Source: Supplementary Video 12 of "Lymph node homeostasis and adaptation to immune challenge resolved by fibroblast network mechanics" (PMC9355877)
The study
The authors study fibroblastic reticular cells (FRCs), the fibroblasts that form a connected network through the lymph node, and test what the surface protein podoplanin (PDPN) and its binding partner CLEC-2 do in the mechanics of these cells and of the tissue.

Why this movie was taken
It belongs to an osmotic shock assay on cultured immortalised FRCs, used to probe the plasma membrane available to a cell. Cells were detached, placed on glass-bottom dishes and left to settle for 30 min, when they remain rounded; they were then exposed to water (0 mOsm, the most extreme hypotonic condition used). Left panel: control FRC with PDPN. Right panel: FRC with PDPN knocked down by shRNA. Imaging is phase contrast with a 20x air objective; there is no fluorescent marker, and grey levels do not report a molecule. One frame every 30 s for 60 min; the clock is printed in seconds. Scale bar 10 µm.

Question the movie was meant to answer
How do the size and appearance of control and PDPN-knockdown cells change over time in water, and do the two differ?

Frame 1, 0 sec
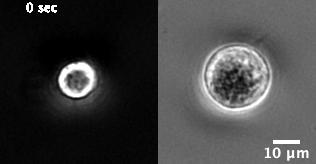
Fibroblastic reticular cells normally spread into a contractile network that carries load through the lymph node. Here two have been detached and have rounded up, so each is roughly a sphere of salty, protein-rich cytoplasm enclosed by plasma membrane on an actin cortex. In water the osmotic gradient drives water inward. Because a lipid bilayer stretches only about 3% in area before it ruptures (PMC2788708), a cell can swell only by drawing on spare membrane held in folds, microvilli, caveolae or internal stores. From other work, PDPN links membrane to cortex through ezrin-radixin-moesin proteins and drives actomyosin contractility (PMC8325952), so losing it could change both the accessible reserve and the resistance to swelling.

At clock zero the control cell is compact, about 14 µm across, and its strongly refracting edge fits concentrated cytoplasm. The PDPN-knockdown cell is about 25 µm across, roughly five to six times the volume if both are spheres. Its smooth, taut outline and the loose, granular contents visible inside suggest it is already swollen and diluted. Clock zero may therefore fall after water contact, though this cell could simply have been larger to begin with; no pre-shock frame settles it. The background is far darker around the control, through display scaling or uneven phase lighting, so brightness cannot be compared between the cells.

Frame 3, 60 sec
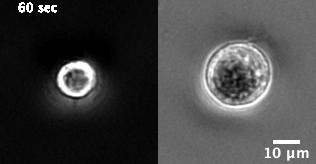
Neither cell measurably changes volume over this minute. The PDPN-knockdown cell stays close to 25 µm across with a smooth, unbroken outline, so if it did swell, most of that happened before the clock started. Its size is now steady, perhaps because membrane and cortex tension oppose further entry, because ions are leaving and lowering the drive, or because small leaks have already dissipated the gradient. The outline alone cannot separate these.

Inside it, granules and bright organelles change position between frames while the dark central mass stays roughly in place. That fits organelles jostling in a loosened, watery cytoplasm, though slight focus drift would add to the effect.

The control cell stays near 14 µm and strongly refracting, so its cytoplasm still holds concentrated protein. Its apparent widening of a few percent is within measuring error. Water usually enters mammalian cells within minutes, so either the control is resisting swelling so far or it has yet to meet the full dilution.

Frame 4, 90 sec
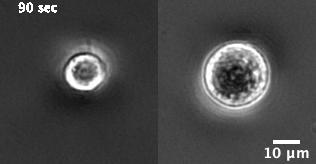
Neither cell shows clear swelling yet, but the liquid around both has just been disturbed, most likely by water being added or mixing. The background brightens around the control and darkens around the PDPN-knockdown cell in the same 30 seconds, and the shading around the control reverses. This makes late arrival of the full dilution more plausible than strong resistance to it, but does not prove it.

The control measures about 14 to 15 µm across, an increase too close to measuring error to count as water entry, and its broad bright rim and dense interior still fit concentrated cytoplasm. It has moved about 4 µm without rolling, since the notch in its rim and the dark patch inside keep their orientation. The knockdown cell stays within about 1 µm of its place, so the control probably slid on weak attachments as fluid moved past; nothing suggests it crawled. Because the optics changed too, its altered rim cannot be read as dilution.

The knockdown cell holds at about 25 µm with an intact outline, so its volume remains steady while its granules keep shifting inside.

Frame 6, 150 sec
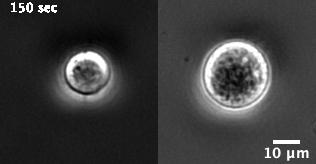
The control cell is now taking up water and swelling. Its diameter rises from about 15 µm to 16 µm by 120 sec and nearly 17 µm now, roughly 35 to 40% more volume if it is a sphere. Growth continues from 120 to 150 sec, when the shading around it stays the same, so optics do not explain it. The rim thins and dims along the lower side and the interior becomes easier to see, as expected if the cytoplasm is being diluted.

A sphere growing this much needs about 25% more surface, far beyond bilayer stretch, so the cell is probably unfolding spare membrane. Its outline rounds out, although a small notch remains, and no blebs appear. Swelling that follows the disturbance near 90 sec favours late dilution over resistance.

The PDPN-knockdown cell remains intact at 25 to 26 µm, a change near measuring error, so the two cells seem to be at different stages of swelling.

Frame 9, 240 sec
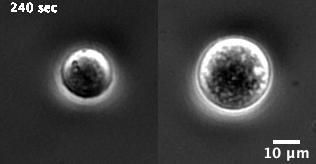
Both cells are now taking up water. The PDPN-knockdown cell grows in each successive frame, from about 25 to 27–28 µm across, adding nearly 30% in volume if it is a sphere. The control continues from nearly 17 to about 18.5–19 µm, adding roughly 40%.

Spheres growing this much need about 20 to 25% more surface, so each cell is probably still releasing folded or stored membrane. Both outlines stay intact, with no blebs, so membrane probably remains attached to the cortex.

The knockdown cell's granules spread outward with its boundary, as if loosely suspended in expanding cytoplasm. In the control, a small ring-shaped body becomes distinct, possibly a swelling organelle or vacuole, while the bright rim fades along the lower side, consistent with dilution.

This corrects the earlier view that the knockdown cell had largely finished swelling: it may simply have started larger. With both cells expanding after the disturbance, late dilution is more likely, and no greater resistance is apparent in either.

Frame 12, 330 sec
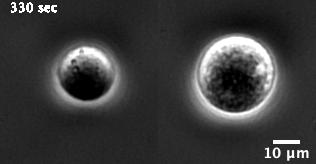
Both cells continue to take up water, but the control now swells faster for its size. Its diameter rises from about 19 to 21 µm, adding roughly 35% in volume, while the PDPN-knockdown cell goes from about 27 to 29 µm, adding nearly 20%. A larger sphere has less surface per volume, which explains part of this difference. The knockdown cell may also be nearer its limit.

Since clock zero the control has at least tripled in volume and roughly doubled its apparent surface, against about 35 to 40% more surface for the knockdown cell. Both must therefore be drawing on a real reserve, probably folds and microvilli, and the control has drawn on more of it. Both outlines stay smooth and unbroken.

In the control, small round bodies stand out as the cell expands, probably vesicles or swelling organelles. One now lies inside the rim where the notch was, so that notch may have been such a body. The darkening lower half may be optical rather than reconcentrated cytoplasm.

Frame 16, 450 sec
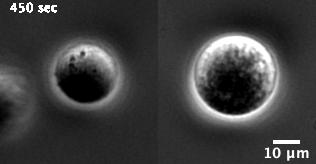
Both cells keep swelling, but volume gain per minute is slowing, most clearly in the control. Its diameter rises from about 21 to 23 µm, adding roughly 25 to 30% in volume over two minutes, against about 35% in the previous 90 seconds. The PDPN-knockdown cell goes from about 29 to 30.5 µm, adding about 20% and slowing only slightly. Slowing is expected as water entry dilutes the solutes that drive it and as surface per volume falls, so it need not mean the membrane reserve is running out. The control has now deployed about two and a half times its starting apparent surface, the knockdown cell about one and a half times, and both outlines remain unruptured and free of blebs.

The control's small round bodies change spacing, with two drawing close and then separating. They are therefore probably loose in a fluid cytoplasm, although changing focus as the cell grows taller could contribute.

A blurred third cell appears beside the control at 450 sec, probably a floating, unattached cell carried in by fluid.

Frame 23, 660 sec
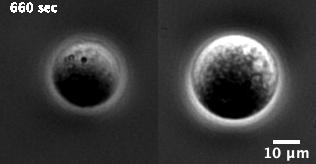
Both cells are still taking up water, but more slowly than before, and the control is still gaining more for its size. Over three and a half minutes the control grows from about 23 to 25 µm across, adding roughly 25 to 30% in volume, and the PDPN-knockdown cell from about 30.5 to 32.5 µm, adding about 16%. The larger cell has less surface per volume, so it should gain more slowly even with the same membrane. Since clock zero, the control has roughly tripled its apparent surface, against about 1.75-fold for the knockdown cell, but their different starting sizes still prevent attributing that gap to PDPN.

Neither cell blebs or collapses, so each is probably still supplying membrane from folds or stores. The control's halo is fainter, consistent with a more dilute cytoplasm, though focus contributes as the cell grows taller.

The control's small round bodies keep rearranging. In the knockdown cell, a bright cluster stays near the same side while fine granules shift, so some contents are probably still held together, which qualifies the earlier picture of loose suspension. The third cell was gone within 30 seconds, supporting the view that it was floating.

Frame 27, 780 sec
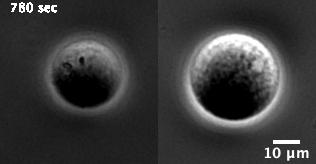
Both cells are still swelling. The control is slowing, whereas the PDPN-knockdown cell keeps roughly the pace of the previous few minutes. Over two minutes the control grows from about 25 to 26 µm across, adding 10 to 13% in volume, and the knockdown cell from about 32.5 to 33 µm, widening a little in each frame and adding 8 to 10%. The knockdown cell shows no plateau, so tension in its membrane and cortex is not yet holding back further water entry.

The control is now about six times its starting volume, so if it kept its solutes its contents would be diluted about as much. Dilution alone cannot stop swelling in pure water. A true plateau would need solute loss, residual salt in the dish or enough membrane and cortex tension. Neither cell shrinks, so there is no visible recovery of volume by ion release, and both outlines stay intact.

In the control, a ring-shaped body approaches a dark body and then moves away, so the cytoplasm remains fluid. The knockdown cell's bright cluster keeps its place while surrounding granules rearrange, again suggesting some anchored contents.

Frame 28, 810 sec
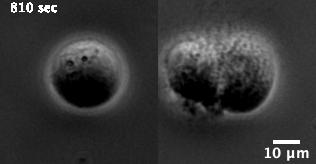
The PDPN-knockdown cell has ruptured. Within 30 seconds its smooth sphere, about 33 µm across, gives way to a two-lobed granular mass about 40 µm wide. The outline breaks up on the side toward the control's panel, where dark, clumped material lies outside the former boundary, while the opposite side keeps a smooth arc. The membrane and cortex therefore probably failed locally and pressurised cytoplasm pushed out. The bright rim fades sharply, as expected if soluble protein escapes and the refractive difference collapses. In CHO cells, distilled water often causes ruptures of this kind, with contents leaking within seconds (PMC7750460).

The second lobe, about 20 µm wide, could be extruded cytoplasm, perhaps with the nucleus. It is also bright on one side and dark on the other like a swollen cell, so it could be, or hide, a drifting neighbour. A knock from such a cell could have helped trigger the rupture.

This cell failed while still swelling, at about 1.8 to 1.9 times its clock-zero apparent surface. The control stays intact near 26 µm despite more than threefold surface expansion. That fits less usable membrane reserve or a weaker cortex without PDPN, but one pair with unequal starting sizes cannot establish it.

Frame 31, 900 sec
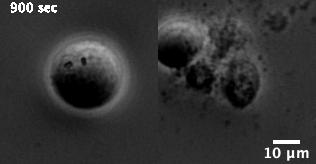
The PDPN-knockdown cell has lost its integrity as a single compartment and is spilling its contents. Most of the collapse occurs by 840 sec: the lobe that kept a smooth arc shrinks from roughly 20 by 29 µm to a granular oval of about 14 by 19 µm, and fine particles scatter well beyond the old boundary, even on the side away from the control. They are probably organelles and cytoplasmic fragments carried out by flow and then diffusing. That arc was therefore not a lasting intact compartment, and the cell as a whole does not reseal.

By 870 sec the remains are a small clump and the oval. Beside them, partly outside the panel, lies a smooth, rounded body that was already there at 840 sec. Its closed rim and its shading, bright on one side and dark on the other, match the intact control, so it is probably a neighbouring cell that drifted in, and it may have made up part of the two-lobed mass. Resealed cytoplasm is a less likely alternative; without a nuclear or membrane marker it cannot be excluded.

The control stays smooth at about 26 µm, with growth now close to measuring error. Its internal bodies barely rearrange, so its membrane still holds.

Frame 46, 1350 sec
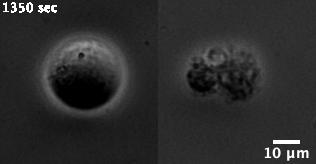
The control cell has almost stopped swelling but still holds its membrane barrier. Over seven and a half minutes it goes from about 26 to 26–27 µm across, barely above measuring error, with no bleb, breach or shrinkage. Water entry and opposing tension or solute loss are probably near balance. Its ring-shaped body continues to shift relative to the dark one, so the cytoplasm remains fluid.

The PDPN-knockdown cell is now a residue. Loose particles disperse, leaving a compact clump about 10 µm across and a more ragged oval that come to touch. These probably persist because cytoskeleton, chromatin and organelles stay tangled after soluble protein escapes. A clear ring 7–8 µm wide emerges between them by 1350 sec, possibly a resealed membrane vesicle taking up water, though focus could have revealed it.

The smooth rounded body seen at 900 sec is gone by 960 sec. Shaded like the intact control, it was more likely a drifting cell than this cell's nucleus or resealed cytoplasm.

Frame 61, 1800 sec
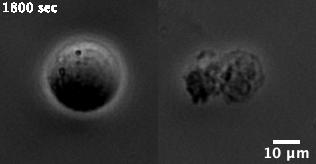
The control cell is holding a near-steady volume, with its barrier intact after about 30 minutes. It stays at 26–27 µm across with no bleb, breach or shrinkage, so water entry and whatever opposes it remain balanced, with no sign of volume recovery. Its dark and ring-shaped bodies shift only slightly.

The PDPN-knockdown remains are slowly loosening rather than collapsing further. The larger mass keeps roughly the same extent but becomes paler and rounder, with a thin curved edge on its outer side and ring-like bodies inside. It may be a nucleus whose chromatin is dispersing in low salt, or debris partly enclosed by membrane and swelling organelles; focus could contribute. The compact clump becomes ragged and, by 1800 sec, splits into dark prongs, probably as entangled cytoskeleton and organelles come apart.

The clear ring loses definition by 1440 sec and only a partial cap is visible later, so the earlier idea of a resealed, swelling vesicle is not supported: it may have burst, deformed or left focus.

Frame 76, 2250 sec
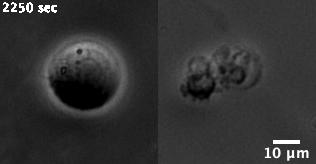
The control cell is holding its volume and barrier while the PDPN-knockdown remains are passively deformed and rearranged. The control stays at 26–27 µm across, smooth and free of blebs, and its small bodies shift only slightly. Water entry therefore remains balanced, with no sign that its membrane reserve is failing or that it is recovering volume.

The knockdown cell's compact clump rounds up again by 1860 sec, so its prongs were not the lasting break-up suggested earlier. It then draws out a single point by 2100 sec and loses it by 2250 sec. The larger mass forms a corner on its outer side by 2160 sec, then becomes shorter, with separate rounded profiles. Such reversible shapes fit a soft tangle of cytoskeleton, chromatin and membrane tugged by fluid; debris drifting past at 2040 sec supports flow, though rotation or focus could contribute.

The thin-edged cap beside the clump persists and is rounder by 2250 sec, so a membrane vesicle is again plausible.

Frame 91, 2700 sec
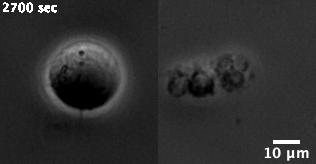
The control cell keeps its barrier but has begun to shrink slightly, while the PDPN-knockdown remains rearrange and lose their thin outer boundary. The control narrows gradually from nearly 27 to about 26 µm across, a loss of some 7 to 8% in volume, and its edge becomes slightly more refracting. A slow loss of water with retained protein fits both. Ion release could drive it, or slow concentration of the bath; focus drift may add to it. From about 2460 sec a fine thread appears at its lower edge, longer by 2640 sec and accompanied by a faint haze at 2700 sec. It could be a membrane tether, debris caught on the surface, or a small leak; escaping protein should lower the contrast, so a large breach is unlikely.

In the knockdown remains, the cap beside the compact clump becomes a nearly complete ring by 2460 sec. By 2520 sec a ring 7–8 µm wide lies on the clump's other side, toward the control. If it is the same body, a membrane vesicle has probably swung round while still tethered. The larger mass shrinks from about 18 to 12 µm as its thin outer edge disappears, leaving clustered rounded bodies. An enclosing membrane may have torn or collapsed, although rotation or focus could also hide it.

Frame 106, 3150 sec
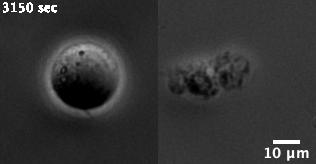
The control cell still holds its barrier about 52 minutes into the recording but keeps shrinking, while the ruptured PDPN-knockdown cell remains a tethered, passively moving residue. The control narrows from about 26 to 25–25.5 µm across, so it has lost roughly 15% of its peak volume, and its edge continues to refract more strongly. Its contents are probably reconcentrating as water leaves, which fits slow ion release or a slowly concentrating bath better than protein leaking out. Its dark body and ring-like bodies shift only slightly. Its fine thread persists from the same point but swings from straight outward to oblique, while the haze near it is gone by 2760 sec. That favours a membrane tether or attached debris moved by fluid and weakens the leak suggested earlier.

In the knockdown remains, the compact clump flattens and turns ragged by 2940 sec, extends a small lobe by 3060 sec, then largely draws it in. The ring toward the control is clear until about 3000 sec, then fades, so the possible vesicle may have collapsed, turned or left focus. The pieces stay together, probably held by entangled cytoskeleton, chromatin and membrane.

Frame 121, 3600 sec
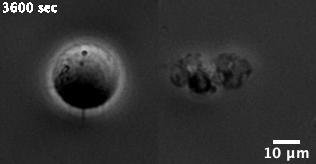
The control cell ends the hour with its membrane barrier intact but visibly smaller than at its peak, while the PDPN-knockdown cell remains a loose residue that never re-forms a closed cell. The control narrows further to about 24.5 µm across without a bleb or breach. It has lost roughly a quarter of its peak volume since about 2100 sec and its edge has become steadily more refracting, so water is leaving while protein stays inside. That would fit slow volume recovery by ion release, though a concentrating bath could do the same. Its thread swings from oblique to straight outward, with about 5 µm visible by 3600 sec, again fitting a tether or attached debris moved by fluid.

In the knockdown remains, the compact clump carries a small dark bead at 3540 sec that lies close against it again by 3600 sec. A thin curved outline returns on the side toward the control by 3540 sec, so the possible vesicle noted earlier more likely turned or left focus than collapsed.

Overall, the control swelled about six- to sevenfold, survived and then partly shrank, whereas the knockdown cell burst after roughly two and a half-fold swelling. That fits PDPN supporting membrane reserve or cortical strength, but one pair with unequal starting sizes cannot show it.

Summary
A cell placed in water swells by osmosis. Because bilayers barely stretch, it must supply surface from folds, caveolae or stores while membrane and cortex carry the rising tension. At clock zero the control fibroblastic reticular cell was about 14 µm across and the PDPN-knockdown cell about 25 µm. Clear swelling began in the control by 120–150 sec and in the knockdown cell by about 180 sec, after a fluid disturbance that reached both near 90 sec, which suggests late dilution. By 780 sec the control was slowing near 26 µm; the knockdown cell was still widening steadily, at about 33 µm.

Between 780 and 810 sec the knockdown cell burst and lost its contents. A cohesive residue, probably cytoskeleton, chromatin and membrane, was tugged about until 3600 sec. The control reached about 27 µm, six- to sevenfold its starting volume if spherical, and never burst. From about 2300 sec it shrank slowly to about 24.5 µm, losing roughly a quarter of its peak volume.

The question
The movie answers partly. Both cells swelled and lost contrast as their contents probably diluted, but their fates differed: the control stayed smooth and closed (780, 1800, 3600 sec), whereas the knockdown cell ruptured at 810 sec and was debris thereafter (1800 sec). The control more than tripled its apparent surface; the knockdown cell reached only about 1.8–1.9-fold.

This fits PDPN supporting membrane reserve or cortical strength, but does not show it. The knockdown cell started larger and may already have been swollen, and at equal pressure a larger sphere bears more tension. There is one cell per condition, no pre-shock frame, and a scale bar in only one panel. In a companion movie of hypotonic swelling from the same study, whose osmolarity its caption does not give, a PDPN-knockdown cell of similar starting size reached 34–35 µm without bursting. Bursting is therefore not inevitable at this size without PDPN.

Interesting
1. The control's late shrinkage is gradual and its edge refracts more strongly as it proceeds, so water probably leaves while protein stays. Swollen cells can recover volume by releasing ions, partly through LRRC8 channels (PMC9399500). Confidence is high in the narrowing but low to moderate in the cause: the cell in isotonic medium in the companion movie also narrows over the hour, so evaporation, focus or general decline may contribute. Confocal volume with a membrane dye, a retained cytoplasmic dye, LRRC8 blockers and bath osmolarity readings would separate these.

2. The thread seen from about 2460 sec could be a membrane tether, perhaps taking up surplus surface as the cell narrows, or attached debris. Its swinging suggests a flexible strand; its identity is uncertain. Membrane and actin labels would identify it, and optical-tweezer pulling would measure tension.

3. The knockdown cell failed within 30 seconds, while still swelling and without visible blebs beforehand. The outline broke up on one side, which suggests a local weak point where membrane and cortex gave way together. A smooth, intact-looking cell lay on that same side from 840 to 930 sec, so a collision may have contributed. I am confident of the sudden rupture, much less of its cause. Fast imaging of membrane, actin and phospho-ezrin/radixin/moesin in many size-matched cells, with PDPN re-expressed, would test it.

